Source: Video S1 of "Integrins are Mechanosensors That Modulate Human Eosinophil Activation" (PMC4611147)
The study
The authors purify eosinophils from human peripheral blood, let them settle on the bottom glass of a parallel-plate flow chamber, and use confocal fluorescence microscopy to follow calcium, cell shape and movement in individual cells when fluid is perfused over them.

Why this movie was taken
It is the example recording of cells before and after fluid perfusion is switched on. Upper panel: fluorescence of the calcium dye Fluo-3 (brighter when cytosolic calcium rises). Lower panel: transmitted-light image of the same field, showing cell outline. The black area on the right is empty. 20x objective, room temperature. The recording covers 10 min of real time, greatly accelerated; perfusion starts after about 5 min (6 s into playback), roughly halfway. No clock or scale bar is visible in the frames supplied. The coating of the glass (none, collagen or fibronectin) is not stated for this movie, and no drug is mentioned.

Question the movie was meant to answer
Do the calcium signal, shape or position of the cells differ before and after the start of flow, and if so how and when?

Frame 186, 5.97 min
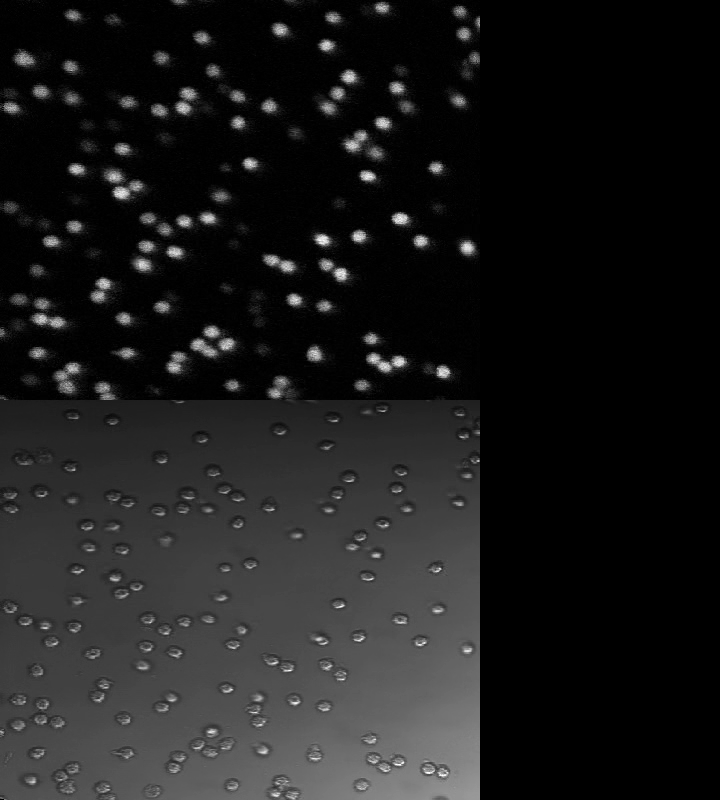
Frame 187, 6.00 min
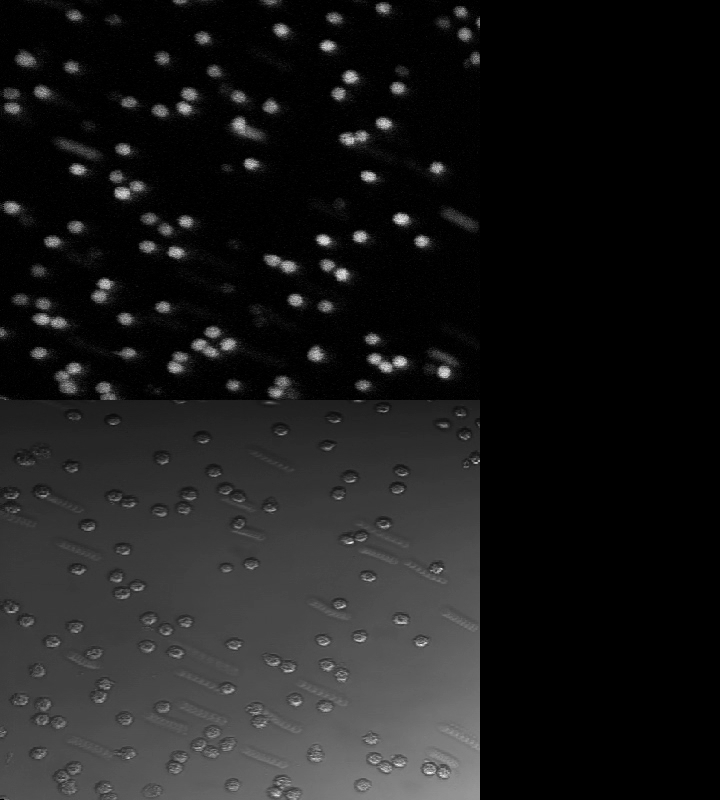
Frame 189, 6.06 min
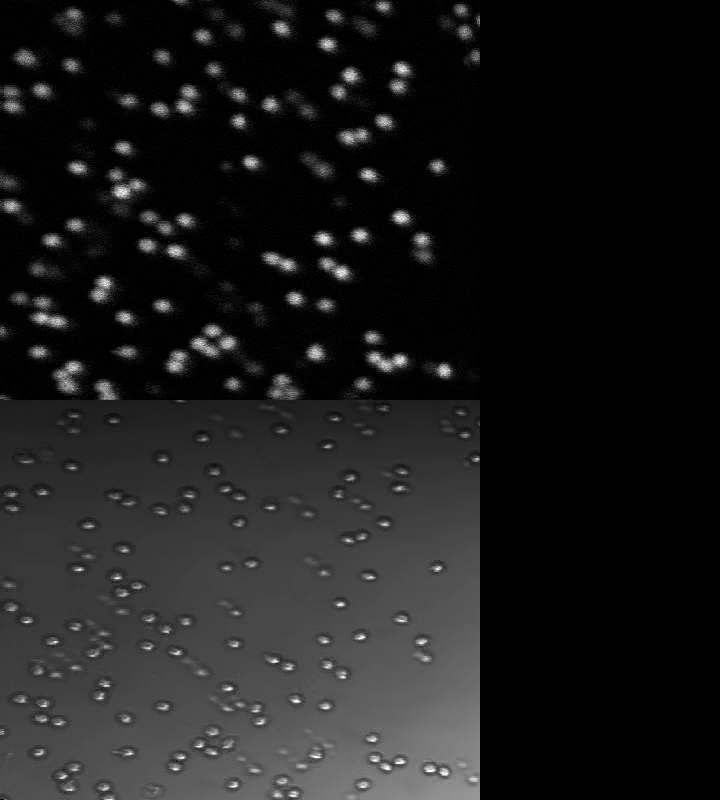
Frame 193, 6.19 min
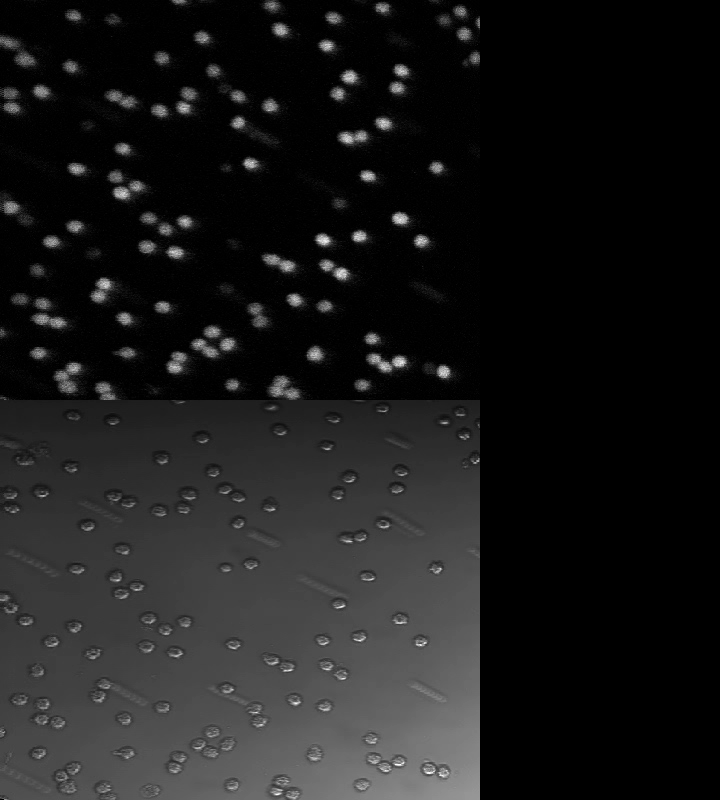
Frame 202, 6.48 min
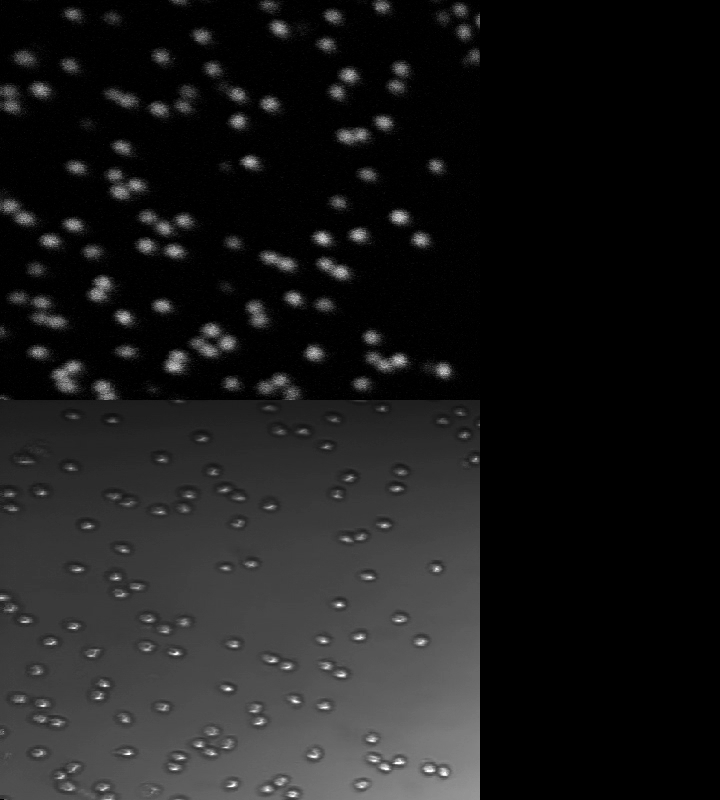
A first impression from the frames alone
A flowing, high-calcium eosinophil is captured by a resident and stays to the end. Seen: from the start to 5.94 min this site holds one cell, with another about two diameters away. At 5.97 min several bright cells crowd it. From 6.00 min a bright newcomer touches the resident and remains while other passers stream on. Later the two-lobed pair merges into a longer, tapering profile (9.13 to 10.00 min). The notes read bright cells that left their places as passers; this one did the opposite, and it is separate from the dim cell that lodged near the top. Established: flowing leukocytes can tether to adherent ones through selectin ligands. Inference: an activated cell may be captured firmly by an activated resident, whereas the dim arrival only rocked on a tether. With two arrivals, the link between calcium state and grip is only a hypothesis.

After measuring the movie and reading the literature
Drifting bright white blood cell sticks beside another
One bright, calcium-loaded eosinophil carried in by the flow really does come to rest against a cell already on the glass and stays to the end, but nothing shows that the neighbour caught it, nine other bright cells in the same frame moved on, and a cell that never became bright stayed as long.

What cannot be shown comes first: whether the resident caught the newcomer needs adhesion blockade or a view of the contact plane, and neither exists. The available chance test did not support capture.

Eosinophils respond to flow with a large calcium rise, then flatten and crawl. Some cells washed in from upstream stop in the field. The first reader picked one that stopped against a resident.

The event is real, once, in the only movie. Until frame 185 the site holds one round cell. At frame 186 three bright cells crowd it; by 187 one has gone and one remains, touching the resident. No neighbour slid in, and field shift is under 2 pixels. The newcomer came in bright: 178, against a resident median of 142 and a median of 44 among 26 moving objects. It stays to the end, its calcium falling slowly to 33. The pair is not shown to fuse; profiles overlap near frames 280-297 and two bodies are visible again.

Touching is not being caught. A landing area of 20-24% lies within a cell width of a resident. I count five lasting or long-held arrivals, two beside residents; chance gives two or more 26-34% of the time. The newcomer looks as sharp as residents within a frame, which suits attachment to glass, though contact cannot be seen from above. It may have arrived in a slow phase of flow.

One measurement speaks for the neighbour's help: the two arrivals beside residents are stiff and the three isolated ones loose. That is 2 of 2 against 0 of 3, exact p = 0.1, with one edge cell and one single-frame value.

Calcium as the cause of grip fares worse. Nine of ten bright moving objects in frame 186 did not stay; a fairly bright arrival at the top is loose; and the dim right-hand arrival, never above 66 while residents peak at a median of 157, stays from 187 to the end.

The source paper reports the main point: upstream cells arrive bright and stick abruptly to glass. Its other figures concern drugs or residents. Capture by adherent leukocytes is known for neutrophils and for tumour cells on neutrophils.

I conclude that this is probably an ordinary landing cell of the authors' class, on glass beside a resident by chance (inference, about 65%). Loose ends: it stayed bright after arrest, and dim cells also lodged, contrary to the paper's "all".

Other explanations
(a) Capture by the resident through cell-cell adhesion, about 23%: contact is real and immediate, arrivals beside residents are stiffer, and secondary capture is known in other leukocytes; but there is one clear event plus one ambiguous event at the bottom edge, contact is within chance, and there are no blocking data. (b) Steric or hydrodynamic arrest against the resident, about 12%: every third frame, including 186, passers appear as compact or doubled spots instead of streaks, so it may have settled in a slow phase; frame averaging (the paper averages eight raw images) could contribute. (c) A resident neighbour slid in: excluded, those neighbours stay put. (d) Already there, drift, focus or splice: excluded. (e) Calcium sets the grip: for, the dimmest two arrivals wobble; against, 9 of 10 bright moving objects in frame 186 did not stay, the top arrival is fairly bright (105-107) yet loose, and the dim right arrival (maximum 66; resident median peak 157) stays from 187 to 311. Brightness and contact go together in this sample, and focus, dye load and cell type are uncontrolled.

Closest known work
PMC4611147 (opened, source): same bright arrival, arrest and later shape change; does not consider landing against a resident. PMC5437312 (opened): states that flowing neutrophils carrying a mutant L-selectin formed more L-selectin-dependent secondary interactions with neutrophils rolling on P- or E-selectin; same geometry, different cell, mechanism tested. PMC3281875 (opened): moving tumour cells tend to be captured by an adherent neutrophil on its downstream side; heterotypic, no calcium. PMC5260098 (opened): HL-60 cells on P-selectin show their calcium burst after a delay from firm adhesion, the opposite order. Eosinophil-on-eosinophil searches gave nothing closer. What is left as new: only that one eosinophil landing happened beside a resident, which is within chance.

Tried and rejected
Listing new tracks mostly returned residents re-detected after focus change or migration, so occupied sites were compared instead. (393,292) was rejected as an arrival because a cell is already there at frame 162; (242,324) is a resident re-linked. Flow sense: streaks lie on an 18-29 degree down-right axis and Fig 1G's arrow points down-right, but the sense in this movie was not proven, so I do not say which side of the resident is upstream. The late dim arrival (31,304) could not be followed securely after about frame 233, so it is not counted as staying to the end. Arrivals already out of the field margins were not counted.

